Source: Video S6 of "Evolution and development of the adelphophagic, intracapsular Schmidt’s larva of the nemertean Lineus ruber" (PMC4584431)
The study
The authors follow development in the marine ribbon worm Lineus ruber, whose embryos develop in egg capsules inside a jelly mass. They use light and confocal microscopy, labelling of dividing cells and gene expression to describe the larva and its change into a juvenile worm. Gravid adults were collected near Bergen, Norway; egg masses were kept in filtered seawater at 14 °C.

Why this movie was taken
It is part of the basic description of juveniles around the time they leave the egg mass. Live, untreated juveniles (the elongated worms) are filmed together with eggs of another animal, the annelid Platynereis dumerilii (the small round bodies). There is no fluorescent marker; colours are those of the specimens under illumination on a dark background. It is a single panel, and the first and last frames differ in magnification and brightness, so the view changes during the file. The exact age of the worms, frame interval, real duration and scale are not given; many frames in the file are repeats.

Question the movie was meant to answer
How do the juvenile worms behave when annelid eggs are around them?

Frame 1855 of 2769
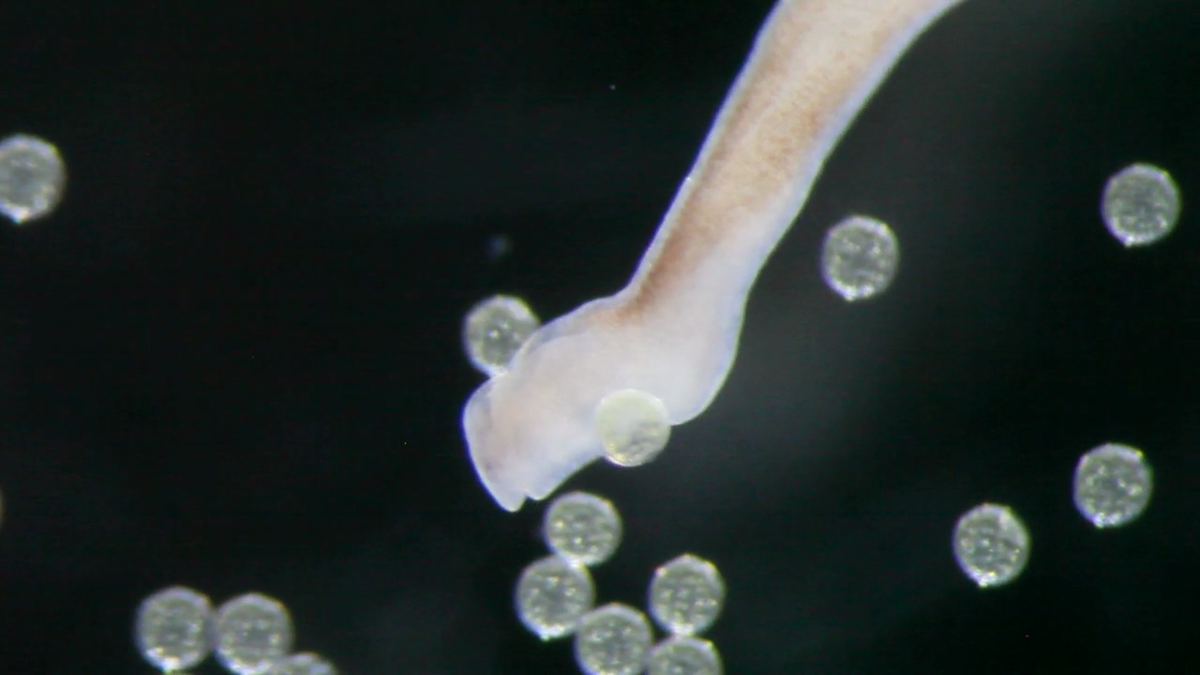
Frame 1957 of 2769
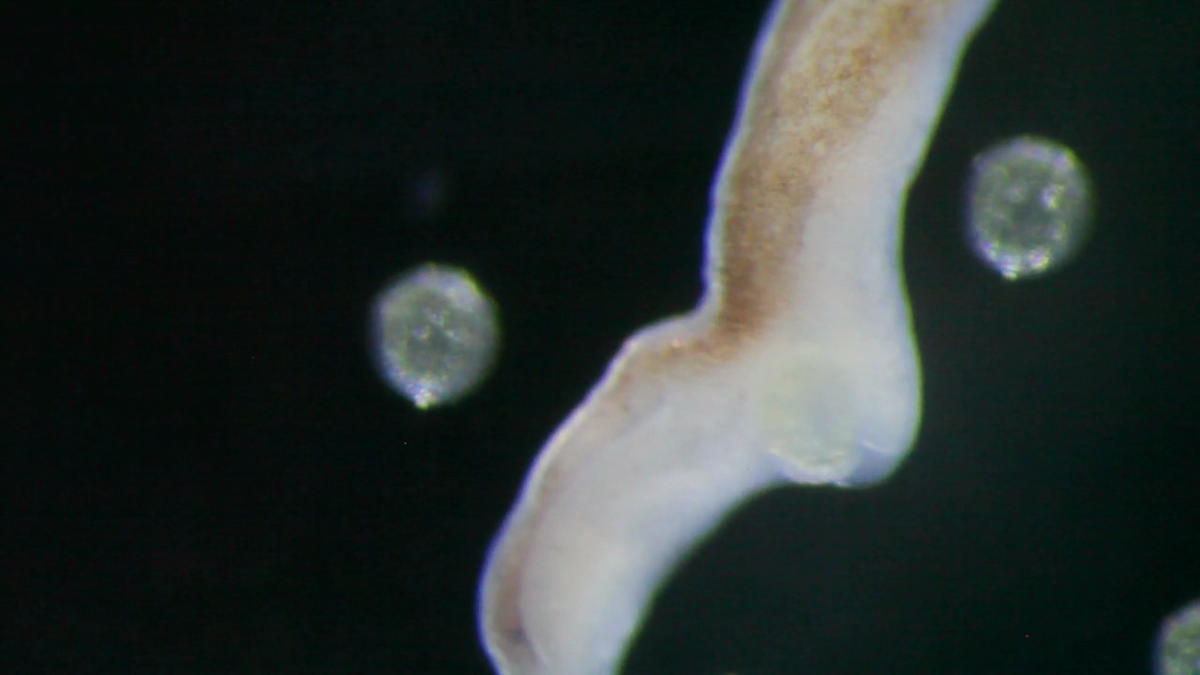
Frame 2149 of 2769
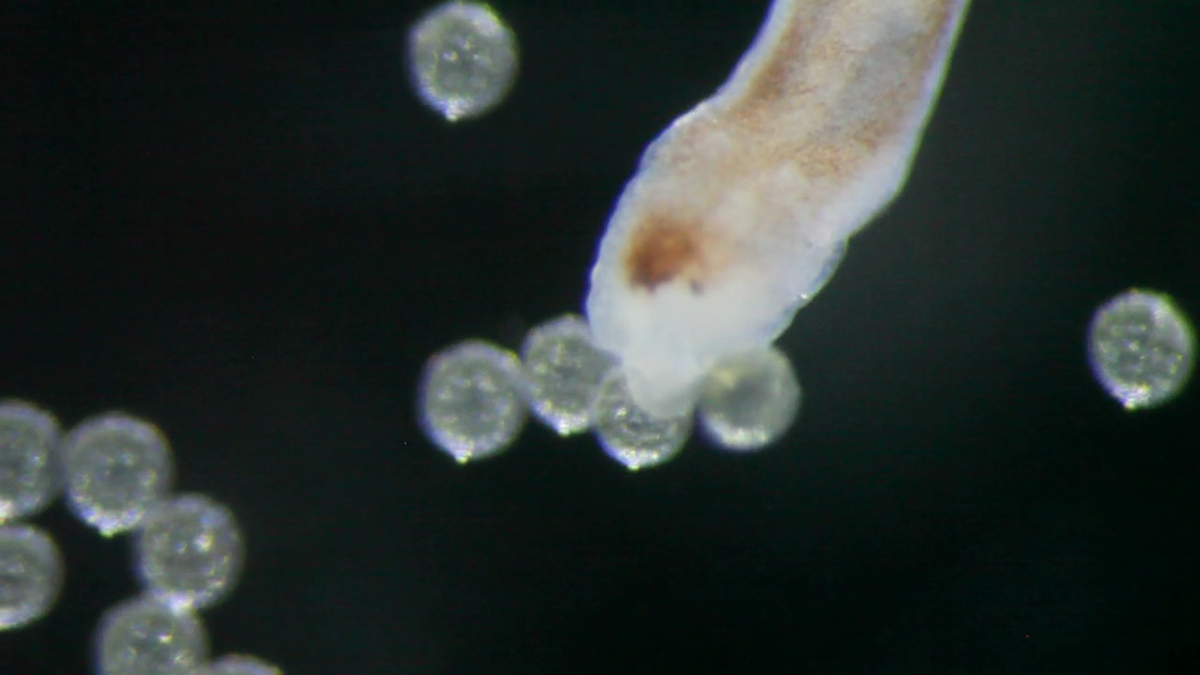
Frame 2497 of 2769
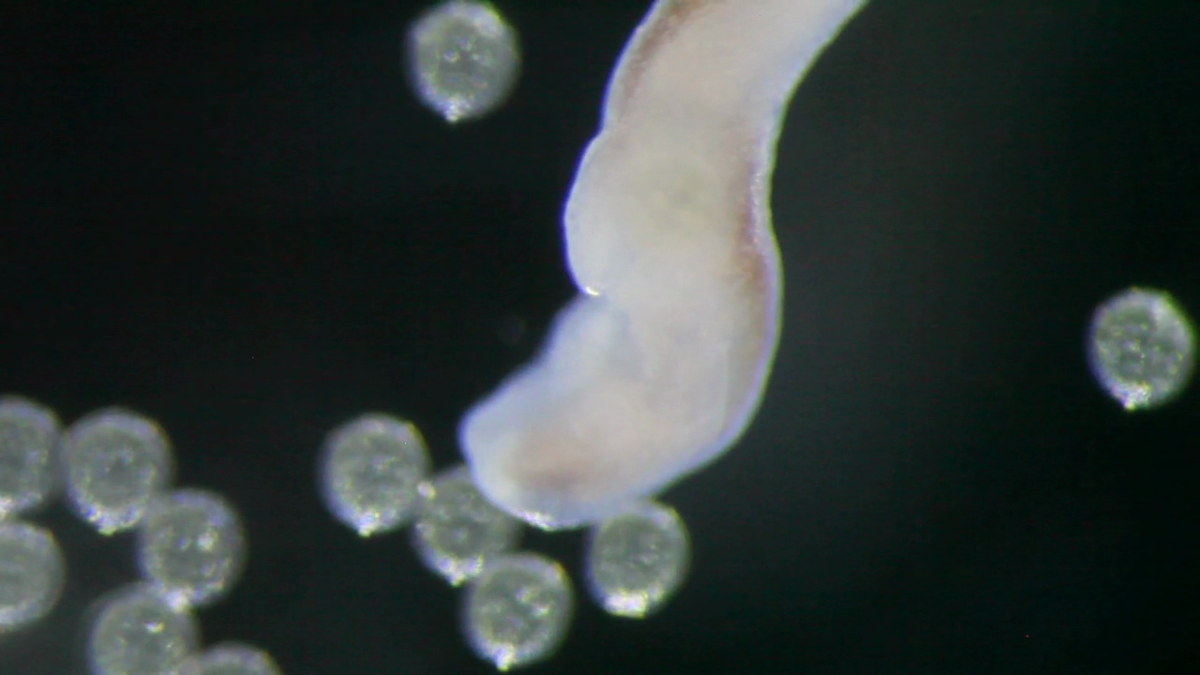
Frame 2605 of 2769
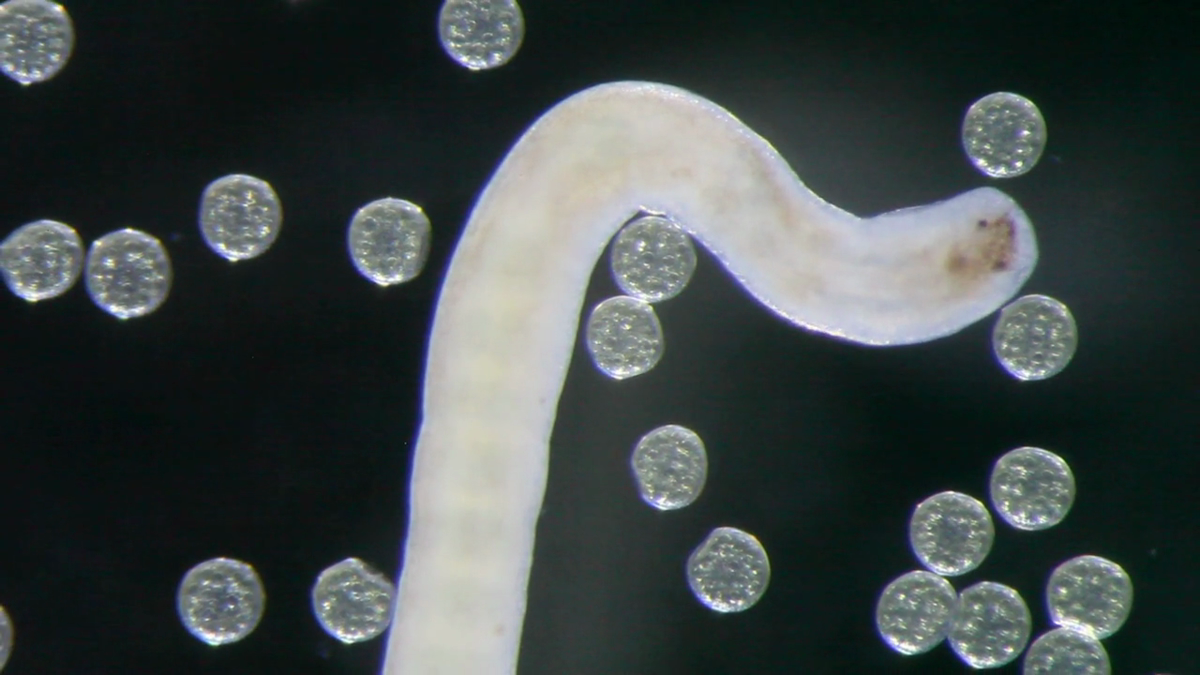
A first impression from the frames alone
The captured egg is carried back along the head after the proboscis has gone. Seen: between about 2149 and 2292 the egg moves roughly two egg diameters toward the trunk relative to stationary distant eggs, while the snout tip moves much less. It lies over the head, out of focus, and then stands in profile at the bulging mouth side. A similar passage follows the first strike (1739-1825). Inference: the head does not simply slide past a resting egg. Something moves the egg, such as ciliary beating, a mucus sheet, or a proboscis thread too thin to see. The repeat makes it look like a routine step between strike and mouth, which the background does not describe.

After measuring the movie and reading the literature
Ribbon worm carries egg along head to mouth
In one clearly filmed capture, a young ribbon worm pulled its proboscis back in and the annelid egg then moved about two egg-widths across the dish along the worm's head to its mouth, but the film does not show whether cilia, mucus or muscle moved it.

What moves the egg could not be tested: there are no tracers, side views or treatments, and no cilia or mucus are resolved. What follows is one clearly filmed event, with a second that fits only partly.

A Lineus juvenile has its proboscis opening at the snout tip and its mouth on the underside farther back, so prey caught by the proboscis must be handed over. In the clear episode the proboscis shoots out, coils round an egg and draws it to the snout. The last stump disappears between frames 2161 and 2166. From then the egg moves 2.0-2.35 egg diameters relative to resting eggs by 2266-2281, while the snout tip moves 0.2-0.8. Along the head it falls 1.7 diameters behind the tip (1.2-2.3) and closes on the ventral bulge by 2.2 (1.5-2.8). It also leaves the focal plane of its neighbours. The egg was carried; it was not a resting egg being overrun.

Several measurements pull the other way. In a straight line the egg-to-tip distance grows by only 1.25 diameters. Against the eyespot the answer is about one diameter on a fixed axis but about half on the turning eye-tip line, so I no longer say that the egg passes the eye. The head turns by some 34 degrees and the worm rolls until its dorsal pigment has changed sides, which accounts for much of the later 'profile' view. In the first strike the egg falls back 0.8 diameters along the head but travels forward with it over the dish. So trunkward movement over the dish is seen in 1 of 2 strikes, and falling back along the head in 2 of 2. 'Routine' is too strong.

Adhesion with ciliary or mucus transport, helped by bending, fits best (about 45%): these juveniles glide and ribbon worms wear a gliding mucus coat. Muscle alone is close behind (35%): in the opening sequence another encounter ends with the egg at the mouth region simply because the head bends round it, no proboscis visible. A hidden thread remains possible (12%), though none appears in enhanced images.

The paper says only that juveniles can prey on these eggs. The nearest paper opened, a review, describes adhesive proboscis capture and swallowing without a strike. The kinematics of the carry is what is left, and the classic feeding studies, unread here, may already describe it. Three other movies opened could not test it.

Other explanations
1. Muscular bending, shortening and rolling of the head carry an adhering egg, with no surface transport: about 35%. For: in the opening sequence (116-271, 1 of 1 measured) a juvenile brings an egg to its mouth region by bending round it with no proboscis seen; the egg moves about 0.9 D, the tip 2 D; roll and turning accompany the whole carry. Against: gain on the tip in the first bout (0.45-1.50 D) while eye-tip distance stays 95-107 px, although the ventral surface could still shorten unseen.
2. Thin proboscis loop or sticky thread still towing: about 12%. For: the proboscis towed the egg until about 2156; a thin thread is below resolution. Against: no strand in enhanced crops; retraction through the terminal pore should pull toward the tip, not beyond it.
3. Projection from roll and tilt alone: about 5%. For: later bout coincides with tilt. Against: 1.3 D dish displacement by 2211 before the end-on pose.
4. Head slides past a resting egg: under 3%. Against: dish displacement and focus change.

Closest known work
Nearest opened: PMC6410017, review. Same: heteronemertean proboscis grips prey with glue-like secretions; eversion is optional (Cerebratulus lacteus swallows prey directly); mucus coats the body and aids gliding. Left as new: only the kinematics of an egg carried along the head after the proboscis is gone, in one clear event.
PMC9132205 (opened). Same: sticky proboscis mucus may increase adhesion to prey. Differs: toxin study, no transfer described in the passages read.
PMC4584431 (source, opened): same film; predation stated, transfer not described.
PMC5612019 (not opened): Trichoplax ventral cilia, analogy only.
Jennings & Gibson 1969 and McDermott & Roe 1985 are cited in the review but were not readable here; they may already describe this hand-over.

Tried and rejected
Yellow-hue egg tracking worked at 2196-2311; before that it locked on the body and after about 2316 it was unreliable, so those values were dropped. The first shift table printed zeros through a coding slip and was rerun. The claim that the egg passes the eyespot was dropped after a check. Spin by texture correlation is too weak to separate carrying from rolling with confidence (long-lag r 0.2 at 2166-2186). Thread search found nothing but cannot exclude a very thin thread. No scale or frame interval, so no real speed.

